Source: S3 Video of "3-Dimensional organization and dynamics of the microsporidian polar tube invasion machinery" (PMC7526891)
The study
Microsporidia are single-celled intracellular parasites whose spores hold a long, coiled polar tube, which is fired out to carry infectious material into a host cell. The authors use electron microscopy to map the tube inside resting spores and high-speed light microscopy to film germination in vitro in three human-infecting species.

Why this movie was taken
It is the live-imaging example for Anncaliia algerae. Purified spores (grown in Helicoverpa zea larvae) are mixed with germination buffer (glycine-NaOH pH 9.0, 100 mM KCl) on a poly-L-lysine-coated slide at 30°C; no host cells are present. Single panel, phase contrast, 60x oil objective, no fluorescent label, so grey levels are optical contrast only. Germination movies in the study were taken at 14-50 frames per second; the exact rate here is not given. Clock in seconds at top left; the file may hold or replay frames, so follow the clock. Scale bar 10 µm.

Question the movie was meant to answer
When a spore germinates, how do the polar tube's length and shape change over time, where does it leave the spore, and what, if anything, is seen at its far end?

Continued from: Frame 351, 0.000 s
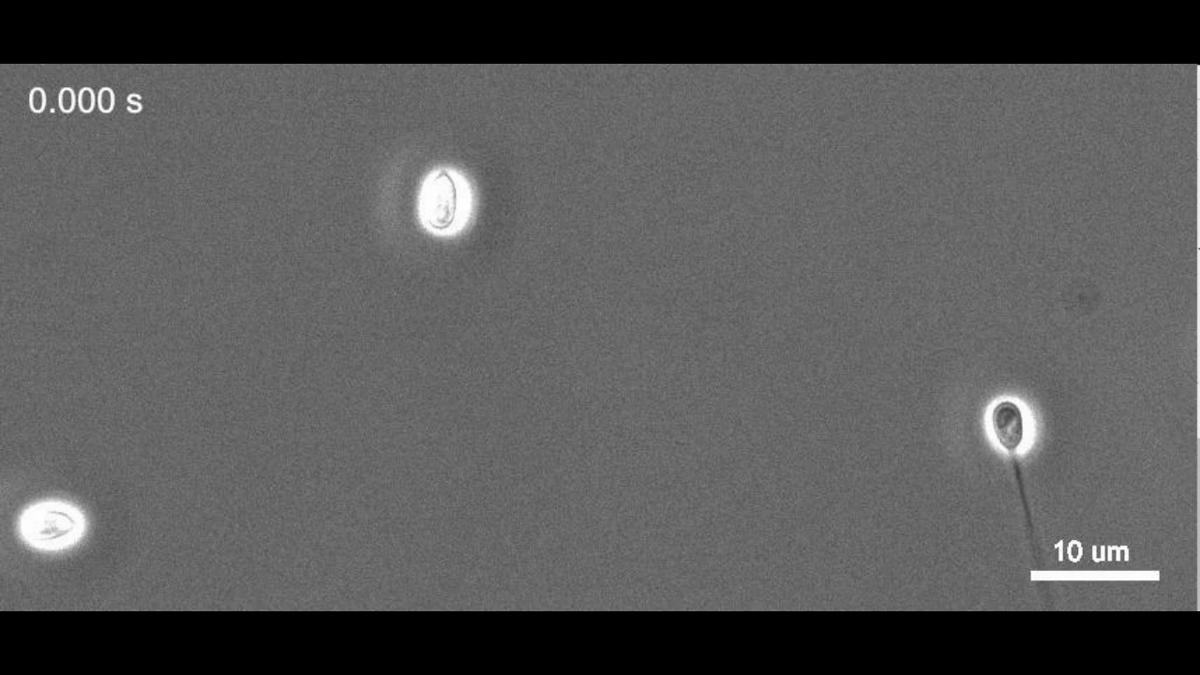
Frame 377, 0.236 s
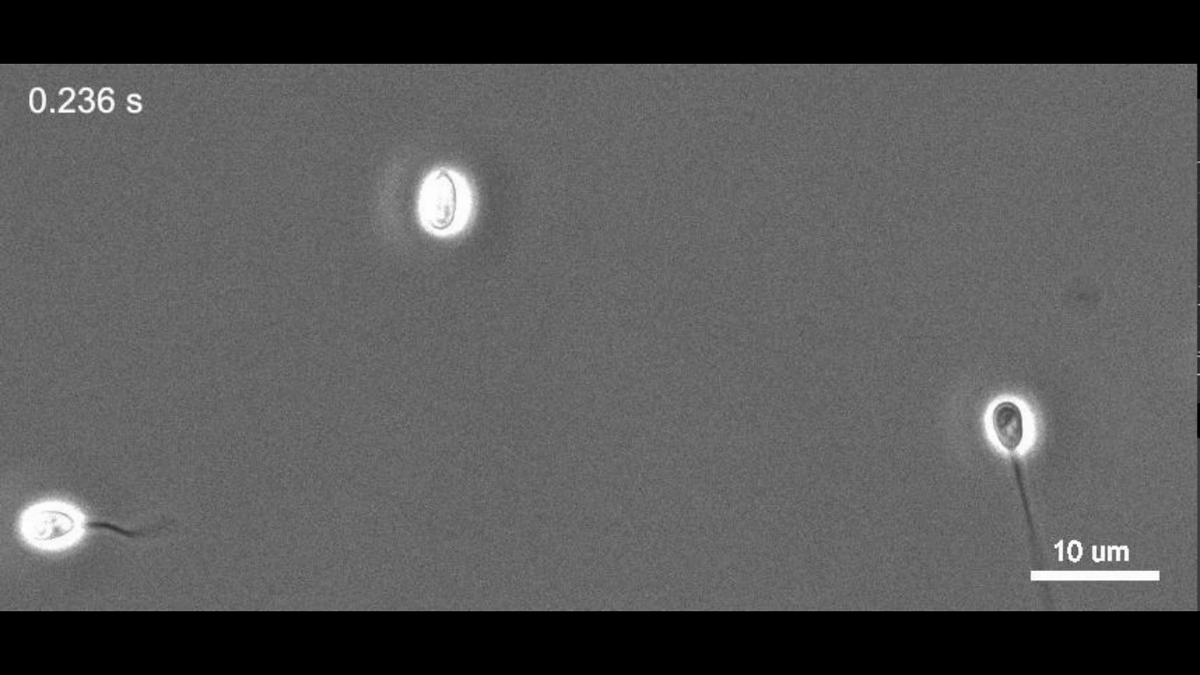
The polar tube's first 60 ms or so of extension are faster than I estimated on the first pass. In this replay of the same firing, the spore shows no tube through 0.118 s, a straight stub of about 2 µm at 0.177 s, and about 7 µm of tube at 0.236 s. That is about 85 µm/s, so my earlier 50 µm/s averaged this burst with a later step in which the faint tip probably left focus and hid further extension.

The spore therefore drives its tube near the later speed almost at once, as expected if pressure was already high when the apical wall opened. The tube leaves at one pole of the long axis and already carries its first bend, so waviness arises during emergence, not after firing ends. The spore's internal pattern has shifted but its body stays phase-bright. No large loss of dense content has occurred, though the spore is so bright that a small loss or dilution would not show.

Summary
A microsporidian spore is a loaded, single-use injector: stored pressure probably everts its coiled polar tube and drives the sporoplasm through it. Alkaline potassium buffer triggered one *A. algerae* spore here. Its apex opened between 0.118 and 0.177 s, and the tube reached about 7 µm by 0.236 s, 64 µm by 0.944 s and 85 µm by 1.180 s, mostly in steps of about 60-135 µm/s. It lengthened at the tip while older bends stayed put, which supports eversion. Meanwhile the spore turned from phase-bright to dark inside an intact wall, mostly between 0.47 and 1.24 s, so contents were leaving or being diluted during extension. After 1.239 s extension slowed sharply as the end left focus; it hooked by 1.416 s, curled into a loop by about 1.53 s, and lay still until 1.888 s. From 1.947 s a body, almost certainly the sporoplasm, emerged; it widened from 2.1 µm at 2.065 s to 2.7 µm by 2.891 s. The tube faded and straightened as it emerged. One neighbour stayed dormant and another had fired beforehand. The later return to 0.000 s was a slowed replay.

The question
For this single spore, the movie answers clearly where the tube exits and how it changes, and partly what it delivers. The tube leaves one pole of the long axis, the apex (0.177-0.236 s). Its straight-line reach rises quickly to about 85 µm (0.236, 0.944, 1.180 s), then nearly stops (1.298-1.416 s); the visible path is about 95 µm, with some hidden in depth. Its shape changes from a straight stub to a regular wave with bends 6-8 µm apart, then a kinked, hooked and looped end, and finally a smoother line (2.065-2.891 s). A rounded body appears at the far end from 1.947 s. Phase contrast cannot show its membrane or nuclei, or prove eversion.

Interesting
1. Cargo waits: the body appears about 0.4 s after the tube stops moving and 0.6-0.7 s after extension slows. In the study's nuclear-label movie of another *A. algerae* spore, the nucleus sits stretched over about 15 µm near the tube's far end for about 0.8 s, then leaves within about 0.1 s. So cargo here may also have been waiting in the tube, held back at its end. A 2.1 µm sphere (about 5 µm³) inside 95 µm of tube would need a lumen of about 0.25 µm; tubes are usually 0.1-0.2 µm wide but can stretch to 0.6 µm (PMC10468886), so it could fit. The delay is firm; what releases the cargo is open. Test: film labelled nuclei, membrane and tube together at high speed.

2. The tube straightens and loses about 60% of its contrast as cargo emerges, while a neighbouring tube stays unchanged. In the study's incomplete *A. algerae* germination, where no body emerges, the tube keeps its waves and most of its contrast throughout 5 s. Filling or internal pressure may therefore help hold the waves; in *Vairimorpha*, cargo-filled tubes are wider than empty ones (PMC10931468). Moderate confidence, since local lifting could contribute. Test: fast 3D imaging of a labelled tube wall.

3. The delivered body widens by about 30% and pales in patches, suggesting osmotic swelling in the absence of a host cell. Moderate confidence, since it may flatten or receive late cargo. Test: vary buffer osmolarity and measure volume in 3D.

